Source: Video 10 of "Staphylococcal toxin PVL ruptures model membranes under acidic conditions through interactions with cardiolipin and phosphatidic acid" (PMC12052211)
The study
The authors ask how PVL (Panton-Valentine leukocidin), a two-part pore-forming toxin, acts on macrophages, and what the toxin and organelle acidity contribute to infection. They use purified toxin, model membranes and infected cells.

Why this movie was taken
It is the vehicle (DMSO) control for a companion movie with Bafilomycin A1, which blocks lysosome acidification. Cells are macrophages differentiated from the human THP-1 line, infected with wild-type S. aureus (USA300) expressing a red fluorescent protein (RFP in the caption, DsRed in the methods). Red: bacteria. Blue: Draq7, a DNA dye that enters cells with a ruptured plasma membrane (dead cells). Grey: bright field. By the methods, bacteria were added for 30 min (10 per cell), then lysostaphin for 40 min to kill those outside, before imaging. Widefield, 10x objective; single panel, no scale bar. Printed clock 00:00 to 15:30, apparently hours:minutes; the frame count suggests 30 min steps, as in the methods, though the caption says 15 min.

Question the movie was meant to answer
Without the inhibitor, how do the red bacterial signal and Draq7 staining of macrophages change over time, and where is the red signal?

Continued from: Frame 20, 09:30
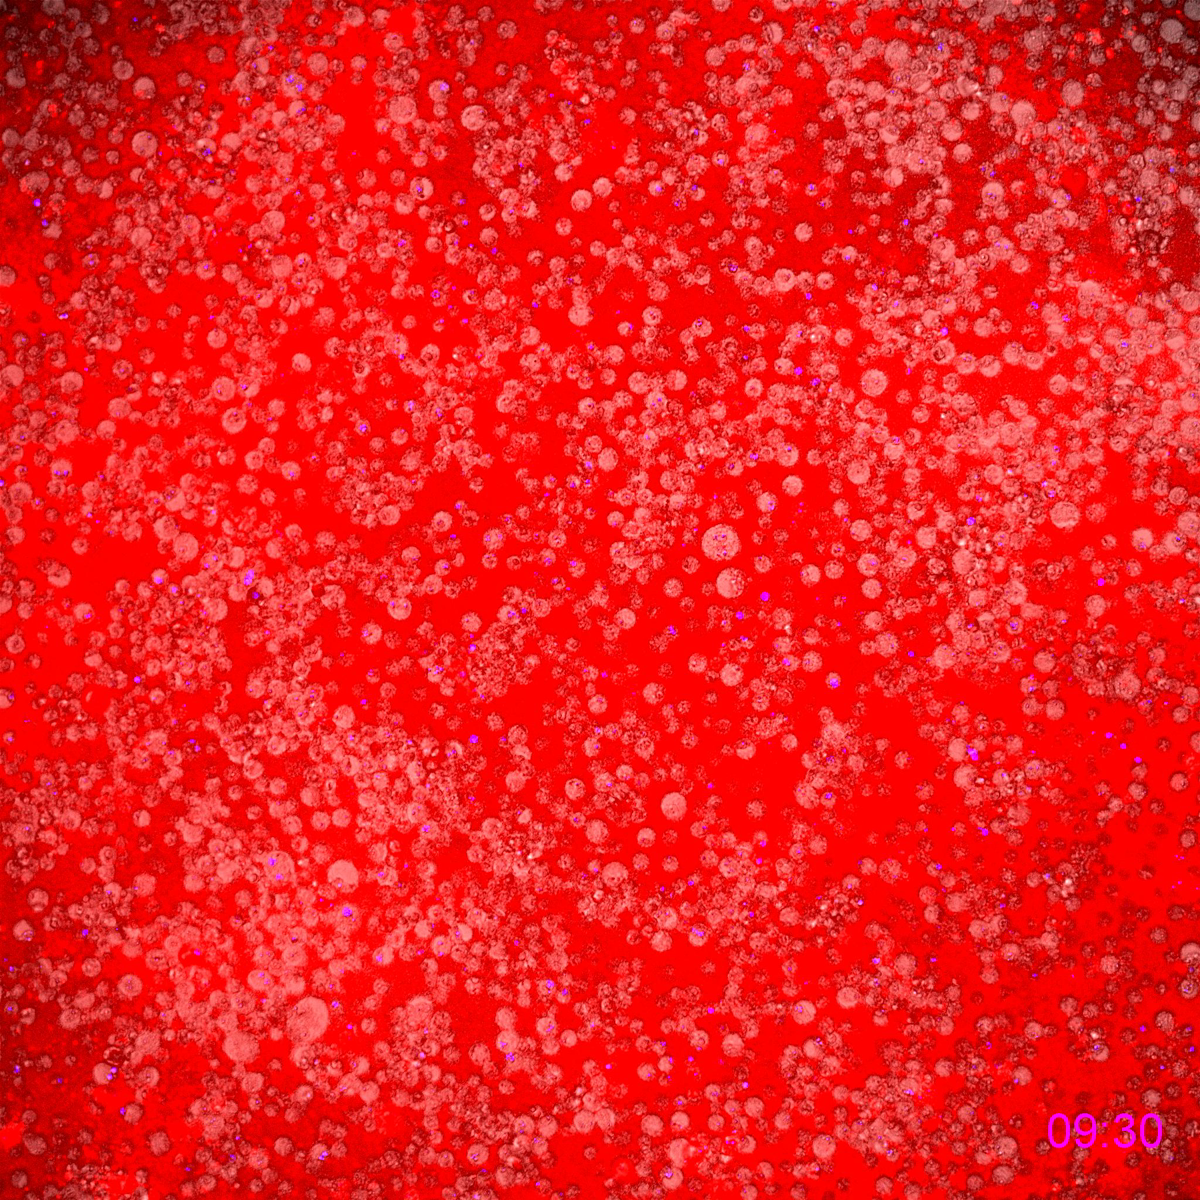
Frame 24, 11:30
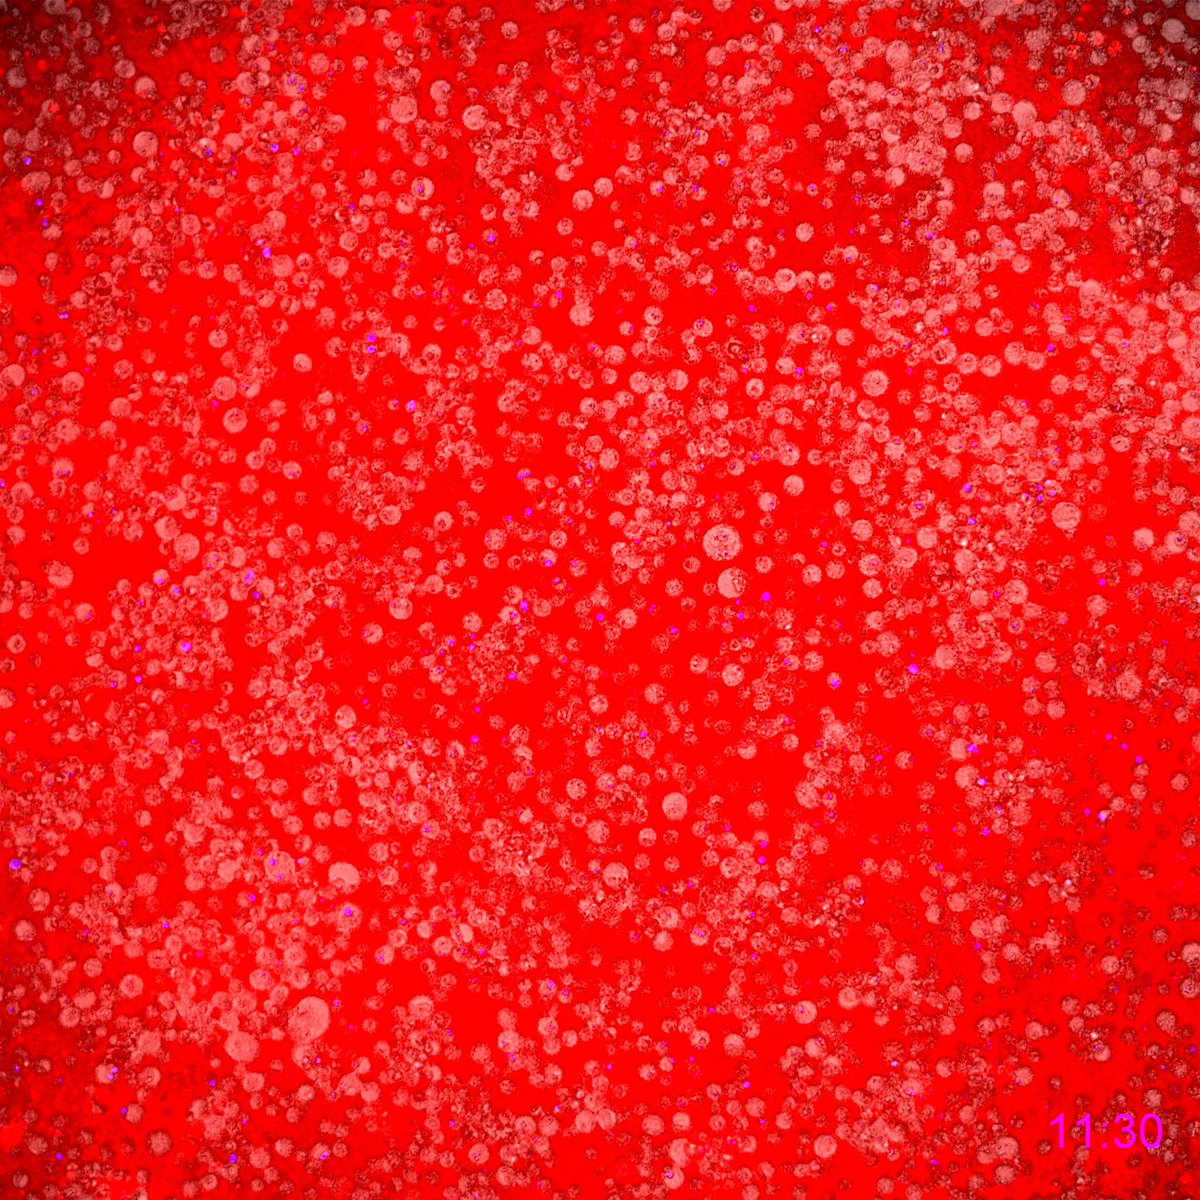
The infected culture approaches a plateau: USA300 forms a mature lawn around dead macrophages, and neither population visibly changes its arrangement. The gaps darken a little more in bright field until about 11:00 and then hardly at all, which suggests that the lawn has nearly stopped thickening. RFP dips across much of the field at 10:00–10:30 and is back, slightly higher than before, by 11:00. Draq7 specks dim and recover in the same frames, so the dip is best read as an optical or display change, not bacterial death and regrowth. Nutrients are probably running low, but saturation hides slow changes in RFP, and because DsRed is a stable protein, steady RFP does not prove that the bacteria are still dividing or even alive.

The swollen macrophage discs keep their places and sizes, as expected of lysed remnants whose cytoskeleton and residual matrix hold their shape. Nearly half of the Draq7 specks drop from view at 10:00, but most of the original set is visible in the same places at 11:00, so the stained DNA is more stable than it looks. A few bright specks are new at each step, with no wave of whole nuclei. Many specks are much smaller than the discs, so they probably mark condensed or fragmented DNA, perhaps in debris, rather than a count of new deaths.

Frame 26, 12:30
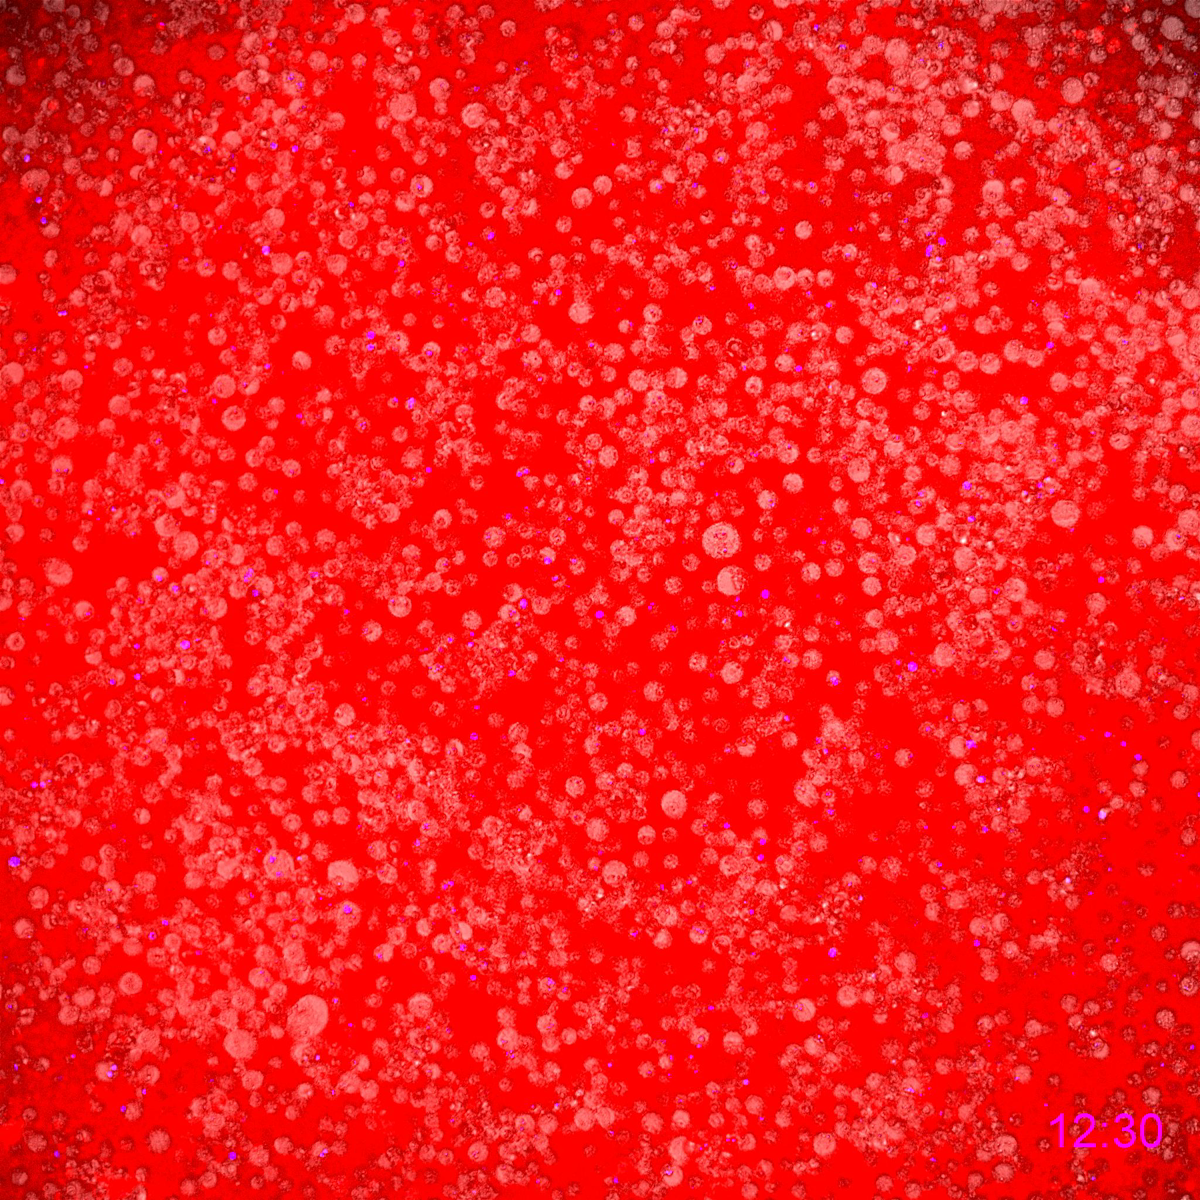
The culture stays at its plateau: neither USA300 nor the dead macrophages visibly change state over this hour. RFP still saturates most gaps and brightens slightly in all the dim corners, while the bright field there and in the gaps no longer darkens. Such a rise without added opacity fits late DsRed maturation or an optical change better than renewed growth, and it is no larger than earlier fluctuations. The swollen macrophage discs keep their sizes and neighbours, so any bacterial proteases or lipases at work are not visibly dismantling them on this timescale.

Most of the Draq7 specks, more than four in five, persist through the hour, perhaps because their DNA is condensed or trapped in debris and so shielded from nuclease. About twenty bright specks newly appear over the same time, a slow trickle rather than a wave.

For comparison with Bafilomycin, this late steady state says little about phagosomal acidity. The informative period is the first few hours, when RFP was still largely associated with macrophages and Draq7 still marked whole nuclei.

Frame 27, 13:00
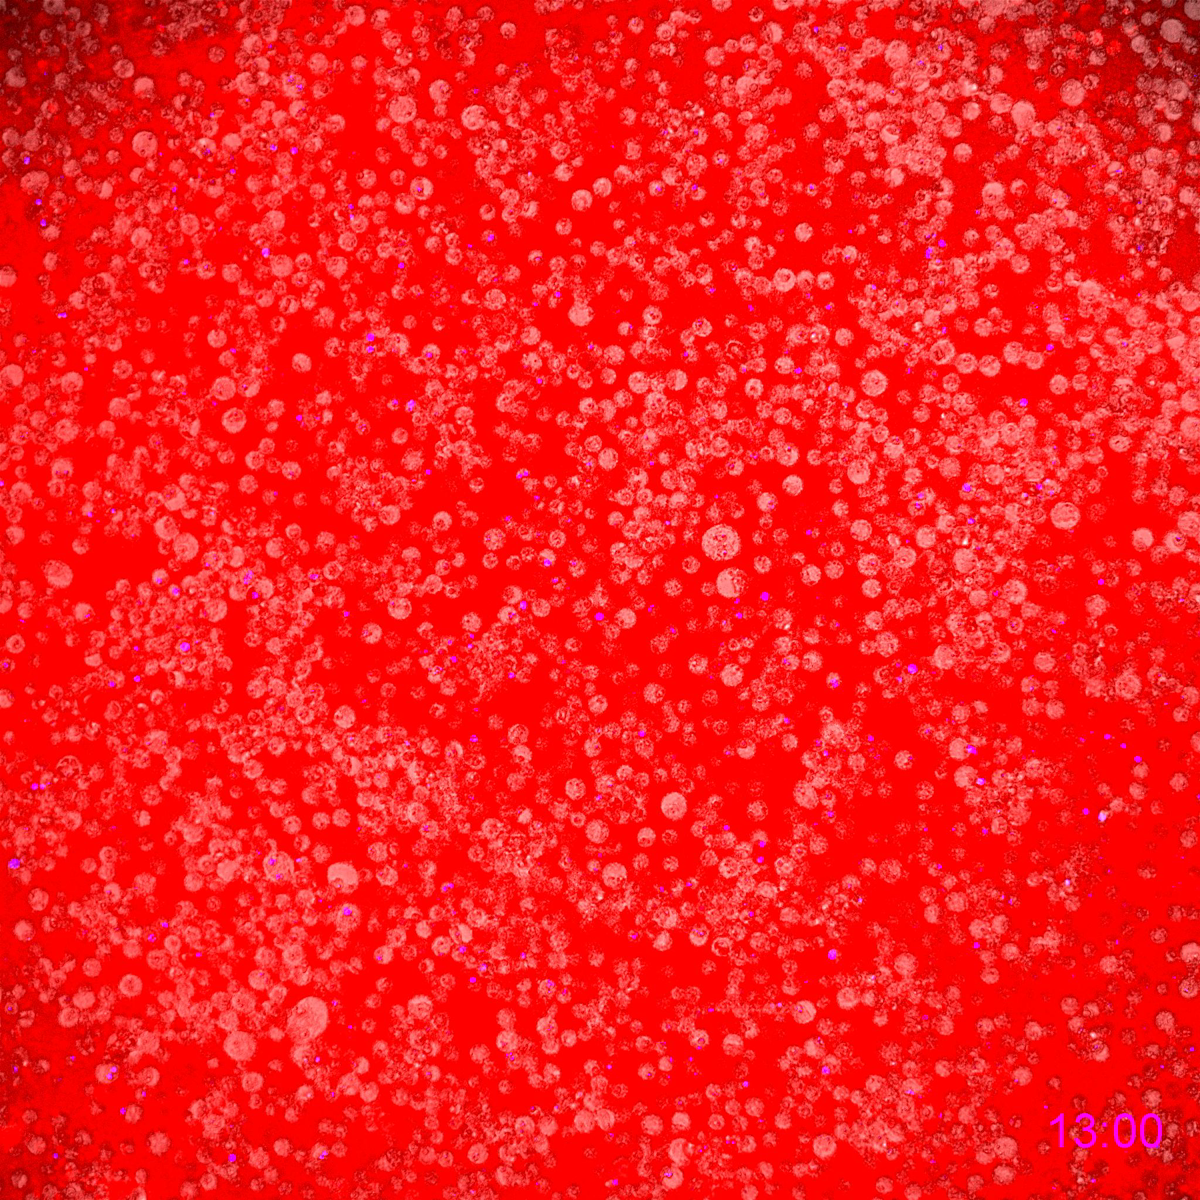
The plateau holds through this half hour: neither USA300 nor the dead macrophages visibly change state. The swollen discs, including the largest ones, keep their sizes and neighbours. Living macrophages would be expected to shift or reshape at least a little in 30 minutes, as they did throughout the first four hours here, so this stillness fits lysed remnants better than stressed survivors. Many discs show sharper internal grain, but this appears in many cells at once and could come from a small focus shift, so I do not read it as bacteria invading the corpses or as the corpses breaking down.

Most Draq7 specks stay in the same places beside or within the same discs, supporting the view that the remaining stained DNA is mainly a stable residue; about ten bright ones are new. RFP rises slightly in all the dim corners, no more than in earlier fluctuations and without further darkening of the bright field, and saturation elsewhere still hides any slow growth or decline of the bacteria.

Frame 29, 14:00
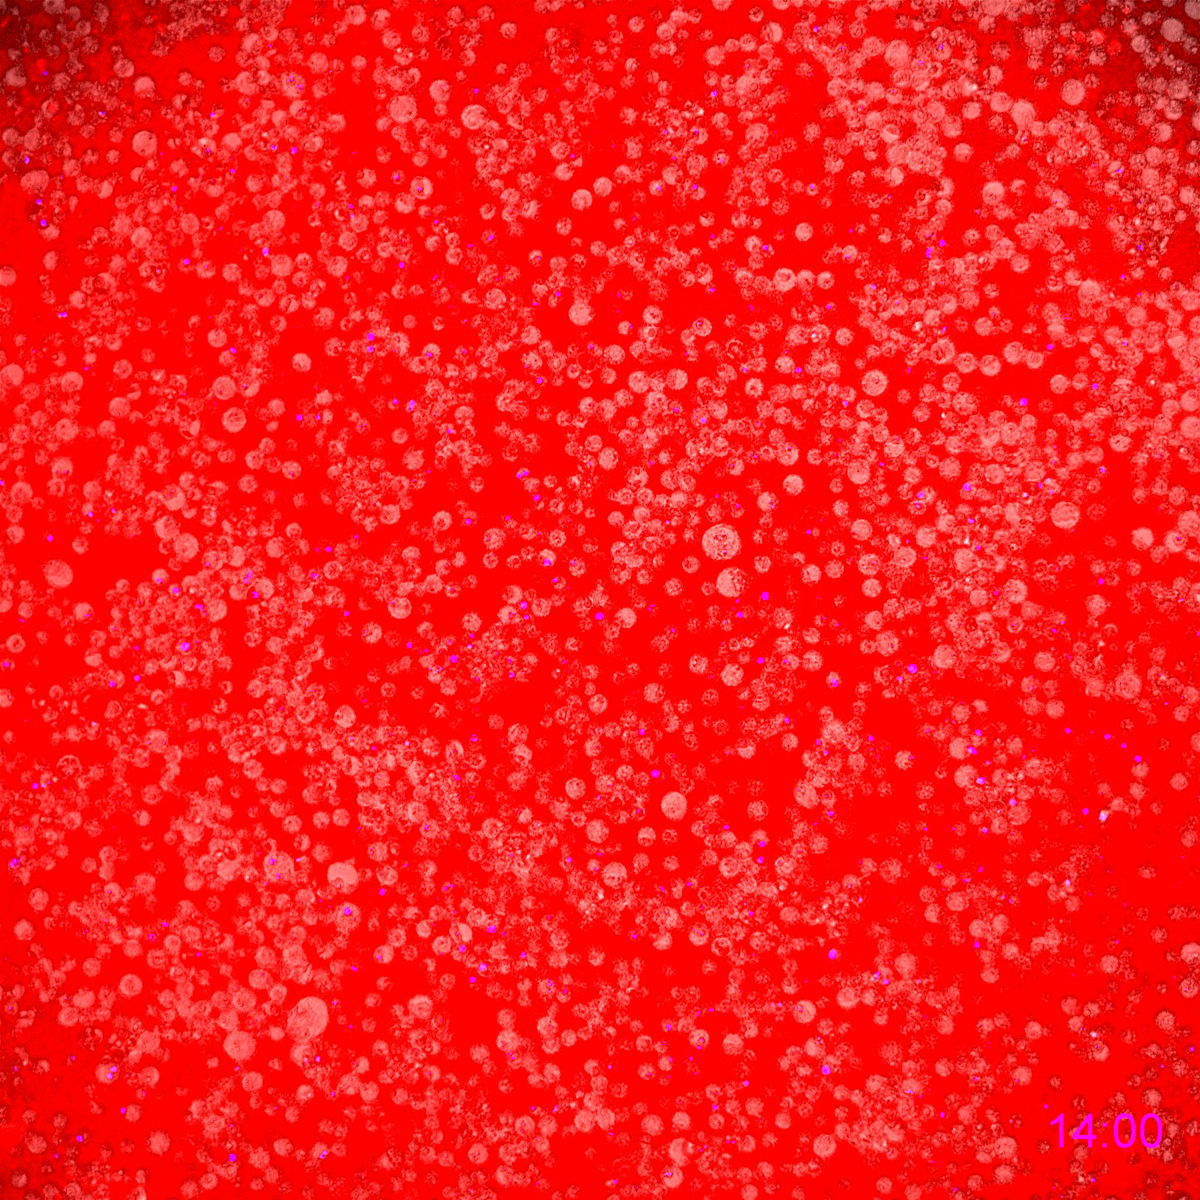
The infected culture remains at its plateau: USA300 keeps its saturated lawn, and the macrophage remains keep their sizes and neighbours for another hour. RFP creeps up again in the dim corners while the bright field stays equally dark, which fits DsRed maturing or accumulating in a lawn that is no longer thickening, or a slow optical change. The grain inside many discs softens at 13:30 and partly returns by 14:00. Because this reverses across many cells at once, it supports my reading of the sharper grain at 13:00 as a focus effect rather than bacterial invasion or breakdown of the corpses.

Most Draq7 specks persist, but about twenty bright ones appear during the hour where nothing was detectable before; one beside a very large disc appears at 13:30 and is unchanged at 14:00. Bright specks do not disappear at a matching rate, so debris drifting in and out is an unlikely cause of them all. Single remnants may still be exposing DNA, or stained debris may be settling onto the lawn. These scattered changes are far from a new wave of death: few, if any, intact macrophages probably remain to rupture.

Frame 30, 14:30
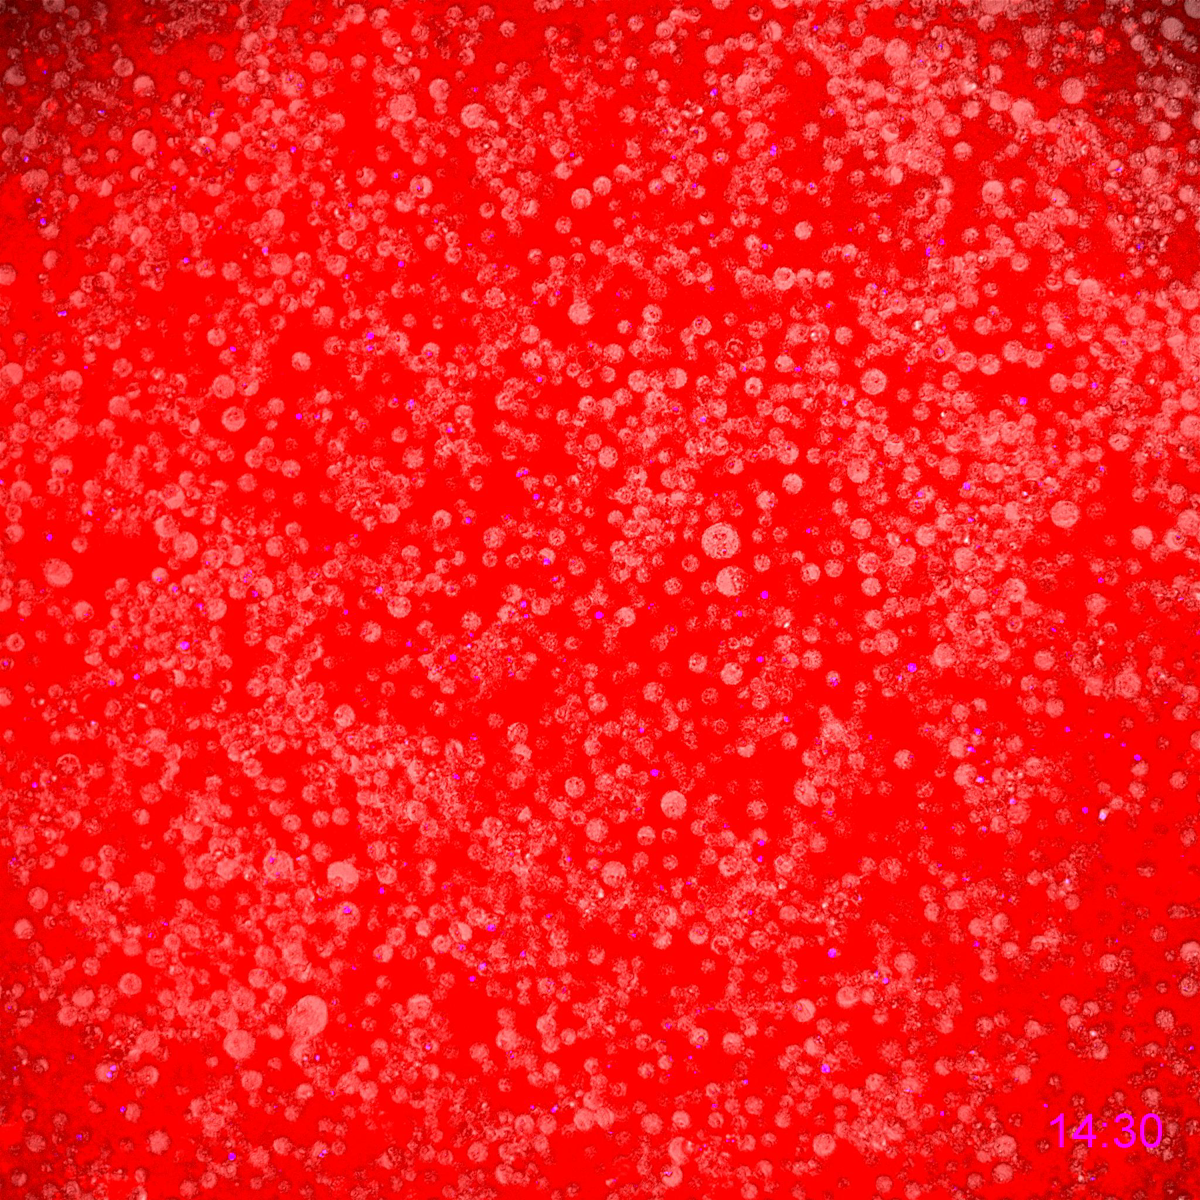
The plateau continues: USA300 holds its lawn, and the macrophage remains keep their sizes and neighbours through this half hour. RFP falls slightly in all four dim corners, not at one edge alone, so discs there look darker and grainier. Draq7 specks dim by about a fifth across the field in the same step, and nearly a third fall below detection. Two unrelated signals falling together, without any clearing of bacteria or shift of the discs, point to an optical or display change rather than bacterial death or DNA loss; the same joint dip occurred at 10:00. DsRed-type proteins are stable and could outlast the cells that made them, so steady RFP elsewhere still does not show that the bacteria are alive.

The specks that remain hold their places, including a short row of them in the lawn between discs. These lie outside any obvious cell body, which supports the idea that part of the remaining stain is DNA in debris rather than in intact nuclei. Very few bright specks are new, and no new wave of macrophage rupture appears.

